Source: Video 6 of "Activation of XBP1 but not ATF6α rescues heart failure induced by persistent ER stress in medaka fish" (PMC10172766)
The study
The authors knock out AXER, a gene encoding an ATP/ADP exchanger in the endoplasmic reticulum (ER) membrane, in medaka fish, to burden embryos with ER stress from fertilization. They then examine development and circulation, and test whether switching on particular branches of the unfolded protein response changes the outcome.

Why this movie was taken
It is one of a series recording the caudal vein above the yolk in AXER +/+ and AXER −/− medaka at successive days from 5 to 9 days post-fertilization (dpf; medaka hatch at 7 dpf). By the order given in the paper's legend, this file is AXER −/− at 5 dpf; no label in the frames confirms this. Single panel, colour stereomicroscope view, apparently without any fluorescent marker; flow is seen from the movement of red blood cells. Scale bar 75 µm. The methods state 10 s recordings for the caudal vein, but no clock is printed, so the frame interval of this 30-frame file is uncertain.

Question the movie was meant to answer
What is blood flow in the caudal vein like in an AXER −/− embryo at this age?

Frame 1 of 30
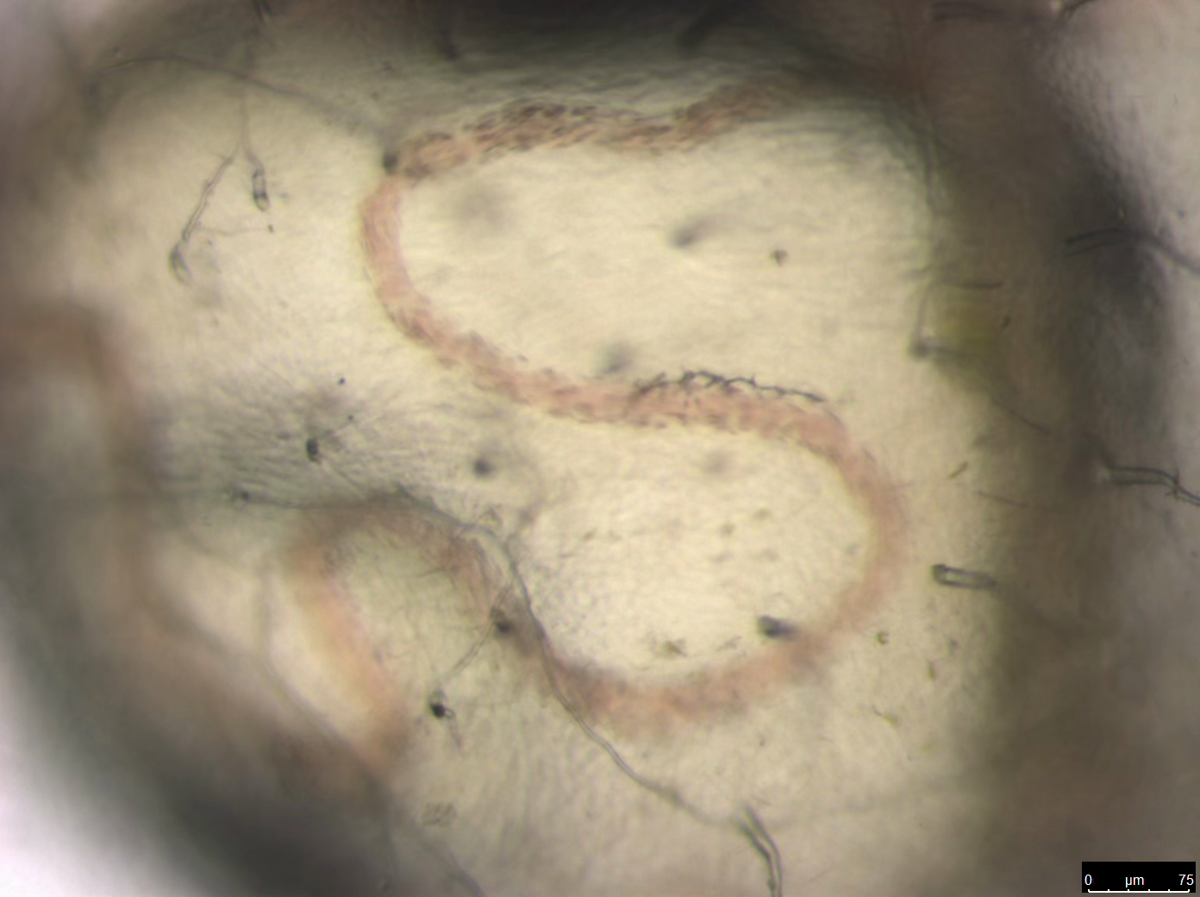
The yolk vein shown here carries blood across the yolk surface back to the heart. In medaka, this venous return normally passes over the yolk before entering the heart's inflow end, and the heartbeat drives nucleated red cells through an endothelial tube. Haemoglobin in those cells provides the contrast, so the column of cells serves as its own flow tracer.

AXER normally brings ATP into the ER in exchange for ADP, and the chaperone BiP needs that ATP to fold proteins. Losing AXER should therefore strain folding in secretory cells, probably including liver and endothelium. The recording asks whether blood still moves properly in such an embryo, presumably AXER −/− at 5 dpf.

At this moment the vein is built and filled: a continuous, sinuous tube roughly 30 µm wide holds haemoglobin-rich red cells through every bend in focus, so vessel formation and red cell production have both occurred. In the upper stretch the cells appear as separate, densely crowded grains lying along the vessel, while around the bends they merge into a smoother column. That could reflect slower or more packed cells upstream or downstream, but focus could also explain it. A branched, dark pigment cell, probably a melanophore, lies along the middle stretch. One frame cannot show flow speed or direction.

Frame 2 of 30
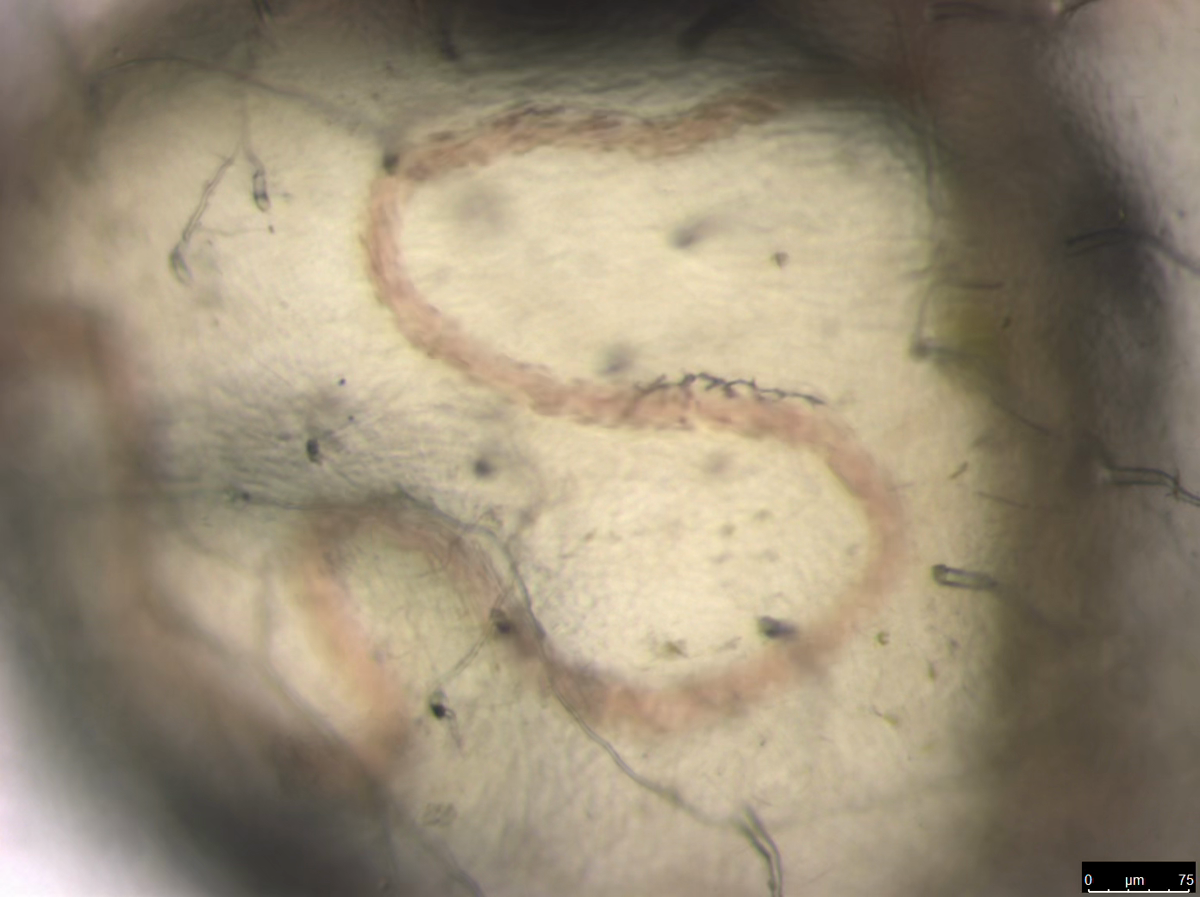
Red cells are being carried from the upper stretch through the first bend, along the diagonal past the melanophore and on toward the deeper loop. The pattern of cells in most stretches reappears about 34 µm farther along this path in the second frame, while the vein's course and the melanophore stay in place. The shift is one-way and shared along the vessel, so blood is moving within the tube, which argues against stasis or a fixed plug. As a return vessel over the yolk, the vein is presumably leading this blood on to the heart.

In the upper stretch, cells that stood out as separate dark grains now run together into lengthwise streaks. Stationary landmarks stay about as sharp, so a change in focus is an unlikely cause. The cells probably blurred more during this exposure, or a different group arrived. Two frames give one step of movement, so they cannot show whether flow is steady or pulsed.

The column stays filled, so this presumed AXER −/− embryo still has red cells and enough pumping to move them. Speed per second depends on the frame interval, which is uncertain.

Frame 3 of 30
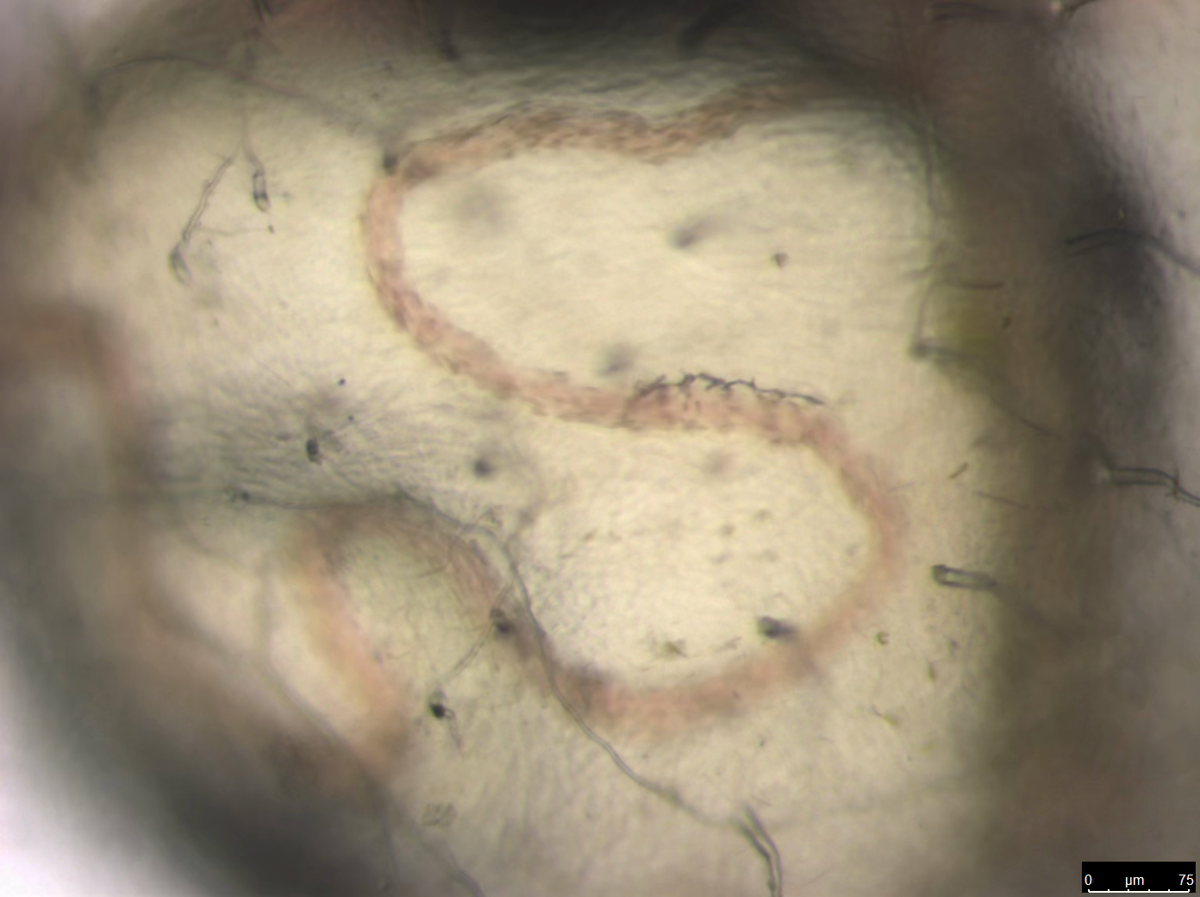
Red cells keep moving through the vein toward the deeper loop, advancing another 35 µm or so, and the column they form is unevenly packed. In the first bend the column is now paler and smoother, while just beyond it, at the start of the long diagonal, darker grains stand out where the cells were more blended a frame ago. The upper stretch is still streaked lengthwise, but in a new arrangement. Since the tube and the melanophore hold their places, the pattern must have been carried along inside the lumen.

The streaks fit elongated, nucleated red cells lining up with flow, though motion during the exposure could also draw them out. The grainier patch is probably a denser group passing through, because the column on either side of it advances at a similar rate. It was not there in the same form before, so nothing yet suggests cells stuck to the endothelium or a clot. The width of the red-cell column changes little.

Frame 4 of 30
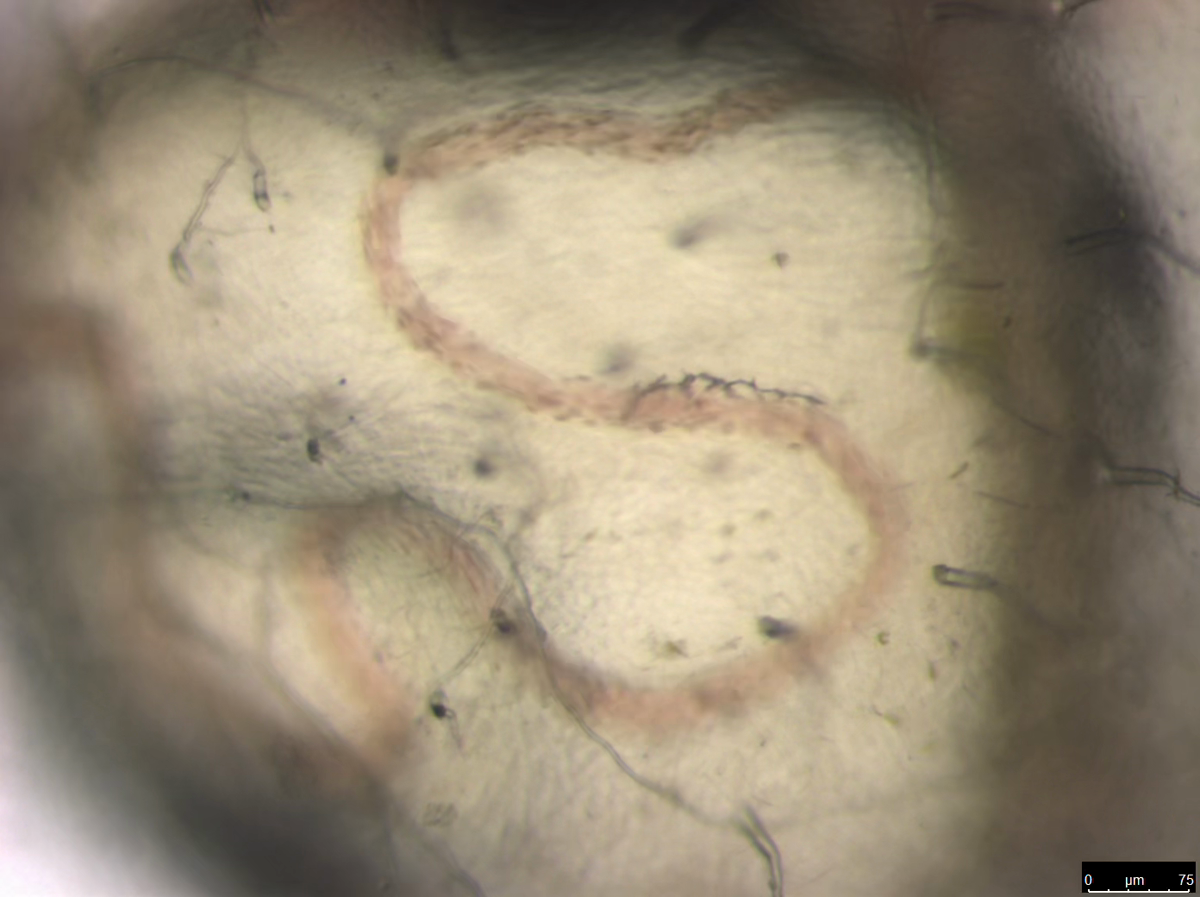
Red cells keep streaming at a similar pace, and the vein shows layered flow, with a faster core and slower cells at its margins. Along the long diagonal the middle of the column has become smooth, while short dark cells remain distinct along its outer and lower edge, beginning just past the first bend and continuing toward the melanophore. Cells along this edge advance only about 20 µm between frames, against roughly 35 µm in the core. In laminar flow, drag at the endothelium slows the outermost cells, so they also blur less during an exposure than those in the centre. Fewer overlapping cells at the edge could make them easier to resolve as well.

The grainy patch seen one frame ago past the first bend has moved on or been replaced by a new arrangement, as expected of passing cell groups rather than a clot. The upper stretch again shows separate, lengthwise cells while the column's advance has hardly changed, so its texture alone is a poor guide to speed.

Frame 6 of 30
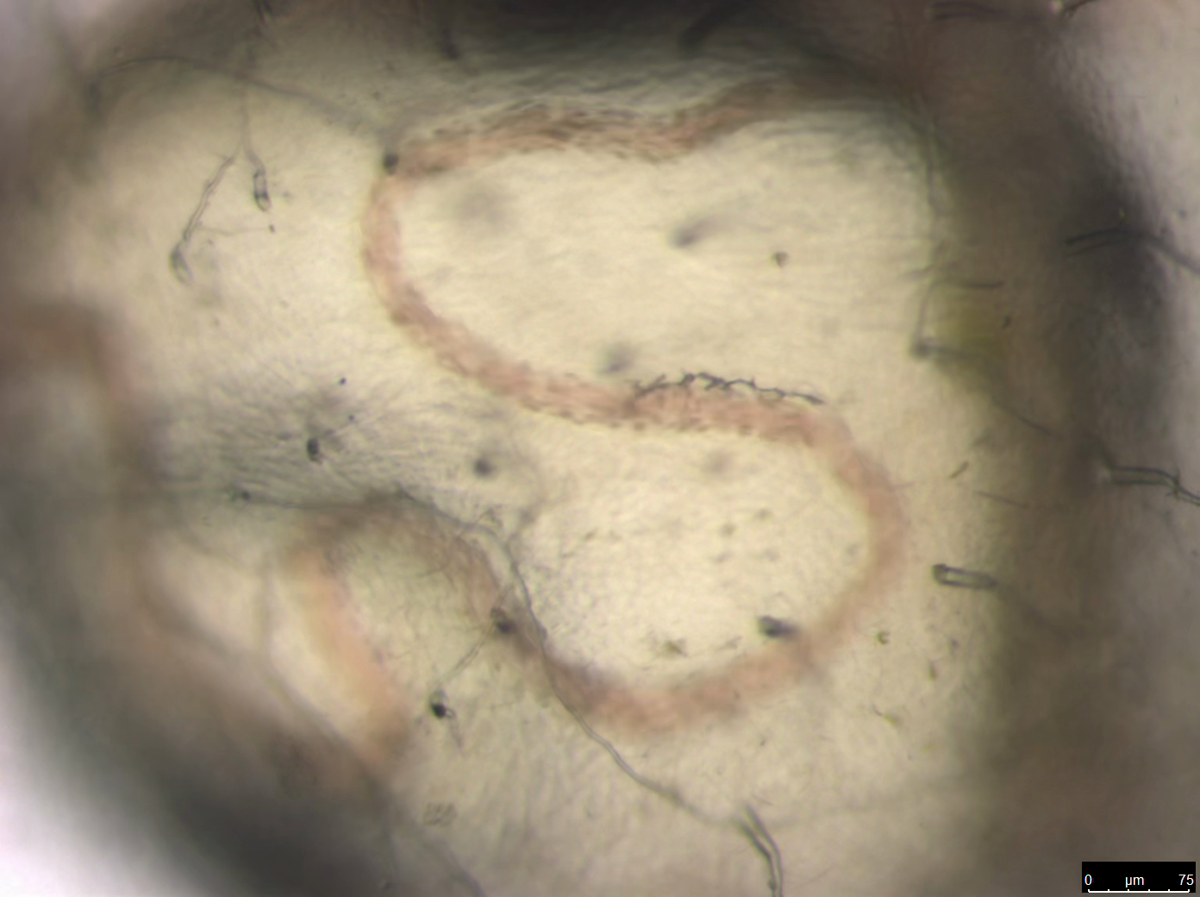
Red cells speed up a little in a filled vein, with no sign of a halt or a gap in the column. Their advance grows from about 33 µm in the step before this to about 38 µm in the latest, as a heartbeat-driven pulse would produce, although a single rise cannot establish a rhythm. Cells in the first bend briefly stood out as lengthwise streaks, then gave way to a paler, smoother column, with a darker group just past the bend. Such rapid turnover fits moving blood of uneven cell density.

Small dark cells again line the lower margin beneath the melanophore, in a changed arrangement, while much of the core is blended. Cells at the outer and lower margin still trail the core, so they are slowed by wall drag yet carried along, rather than adhering to endothelium. Distinct cells also appear toward the inner side just past the bend, so the slower layer is not confined to one wall.

The column keeps its course and nearly its full width, which implies steady venous filling.

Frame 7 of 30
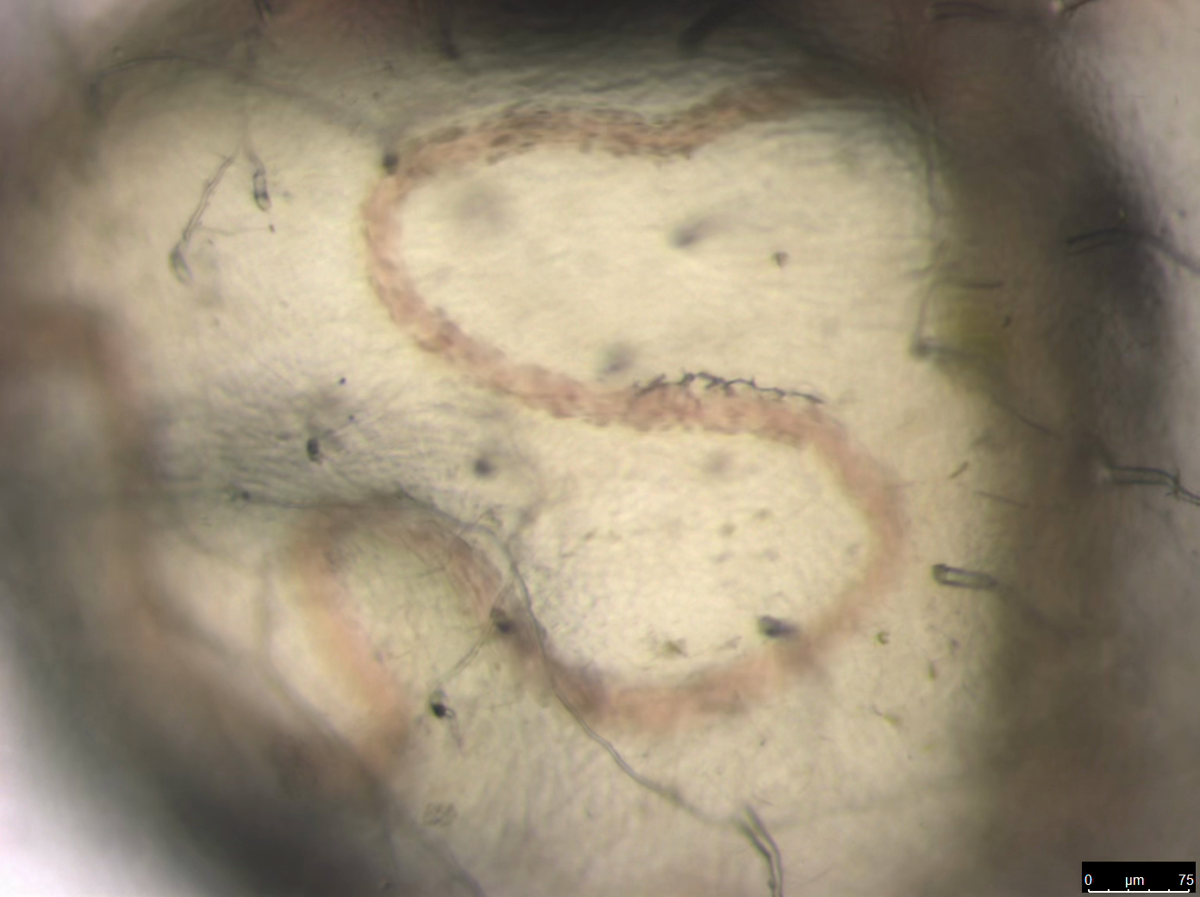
Red cells make their largest advance so far, about 40 µm since the last frame, and the stretches before and after the melanophore speed up together. If no large branch joins or leaves between them, the same volume must pass through each at a given moment, so a shared surge is what a heartbeat-driven pulse should produce.

The cells' appearance does not follow this neatly. In the upper stretch, lengthwise streaks gave way to separate, elongated dark cells, several near either margin as the vessel approaches the first bend. A darker group also stands out on the inner side just past that bend. Meanwhile, the lower margin of the diagonal before the melanophore became less grainy. Because the column moves at a similar rate in all these places, the local differences come largely from cell packing, orientation or depth in the lumen.

Distinct cells at both upper margins fit the slower layer along the wall. No group persists in place as a clot would.

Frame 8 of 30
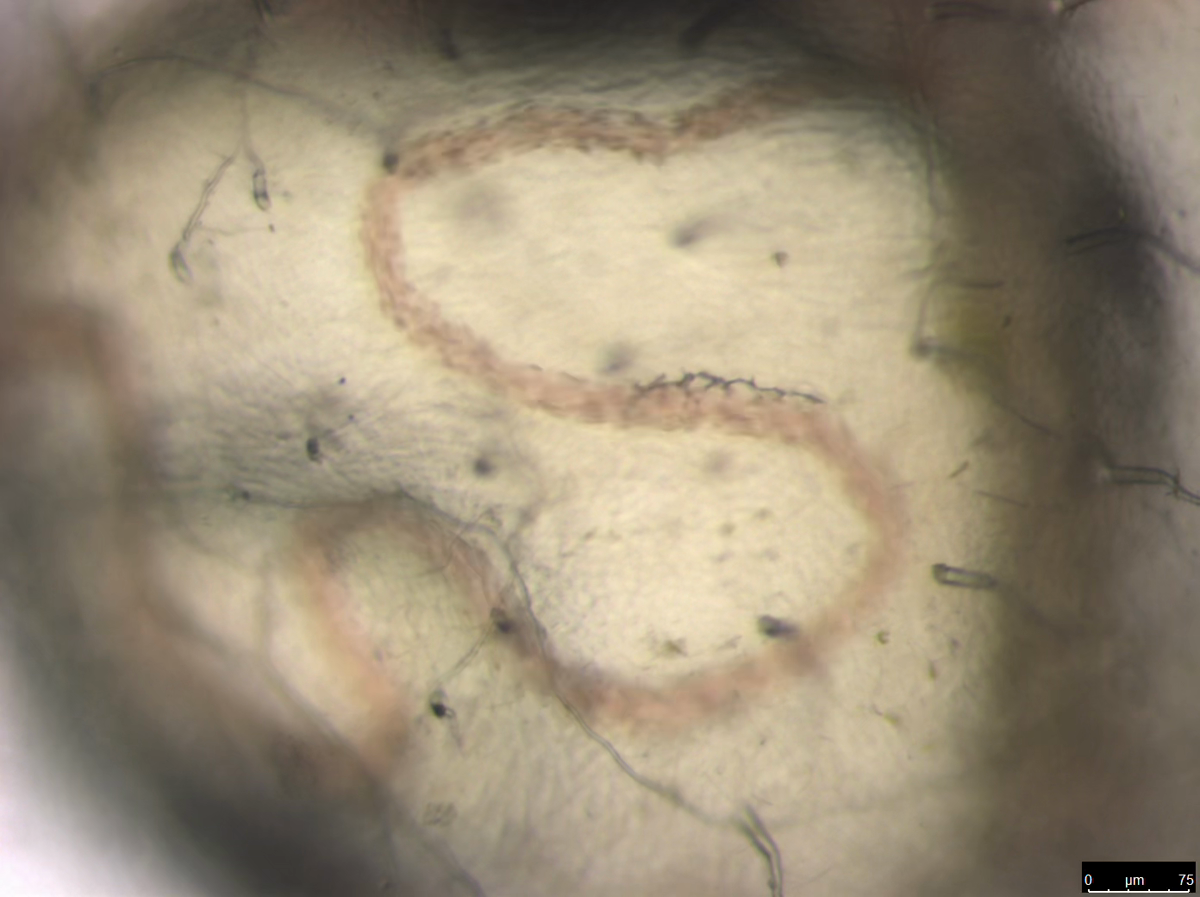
Red cells slow again, advancing about 34 µm after the 40 µm of the previous step, and a denser group has refilled the end of the upper stretch. The few large, dark cells that stood apart near both margins there are gone, replaced by cells aligned lengthwise right up to the first bend. The denser group lay farther up the vessel a frame ago and has simply been carried down. Marginal cells that clear within one frame were likewise being carried along, not held on the endothelium, so wall drag remains plausible and adhesion less so.

The dark group on the inner side past the bend has also dispersed or moved on, and finer grains now spread along the vessel there. The paler part of the column now lies mostly around the bend, where flow would have taken the sparse segment from the end of the upper stretch.

The sequence of slower, faster and slower steps makes one possible heartbeat cycle. Rapid cell replacement indicates sustained perfusion with uneven packing.

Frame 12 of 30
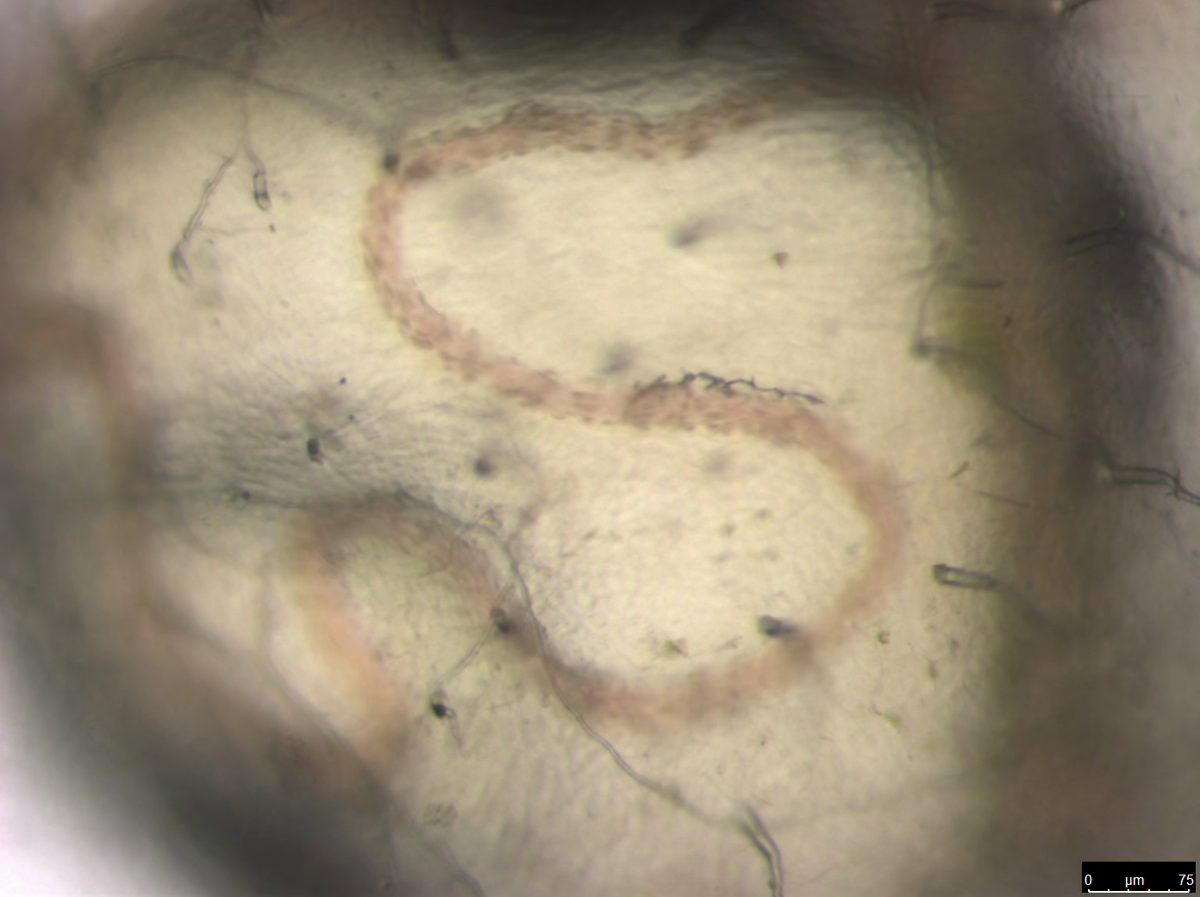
Red cells go through a second swing in speed while carrying a plasma-rich gap down the vein. Their advance rises from about 33 µm per frame to about 40 µm and falls back to 35 µm. A pale patch just past the first bend moves along the diagonal with the cells, step by step, and now lies just before the melanophore, where the column looks slightly thinner. Because it travels at the speed of the blood, it is a gap in the cells, probably filled with plasma, and not a narrowing wall. A dense group of cells follows close behind it.

Just past the first bend, a mostly blended column gives way to separate dark cells along both margins. A dark cluster also gathers where the upper stretch enters the bend. It was less dense two frames ago, so it is probably a passing group rather than a clot.

Cells now stand out in the upper stretch and along the diagonal together, as expected in the slower part of a beat. The dark arc at the melanophore's near end stays in place while cells pass, so it is probably a pigment-cell process over the vein.

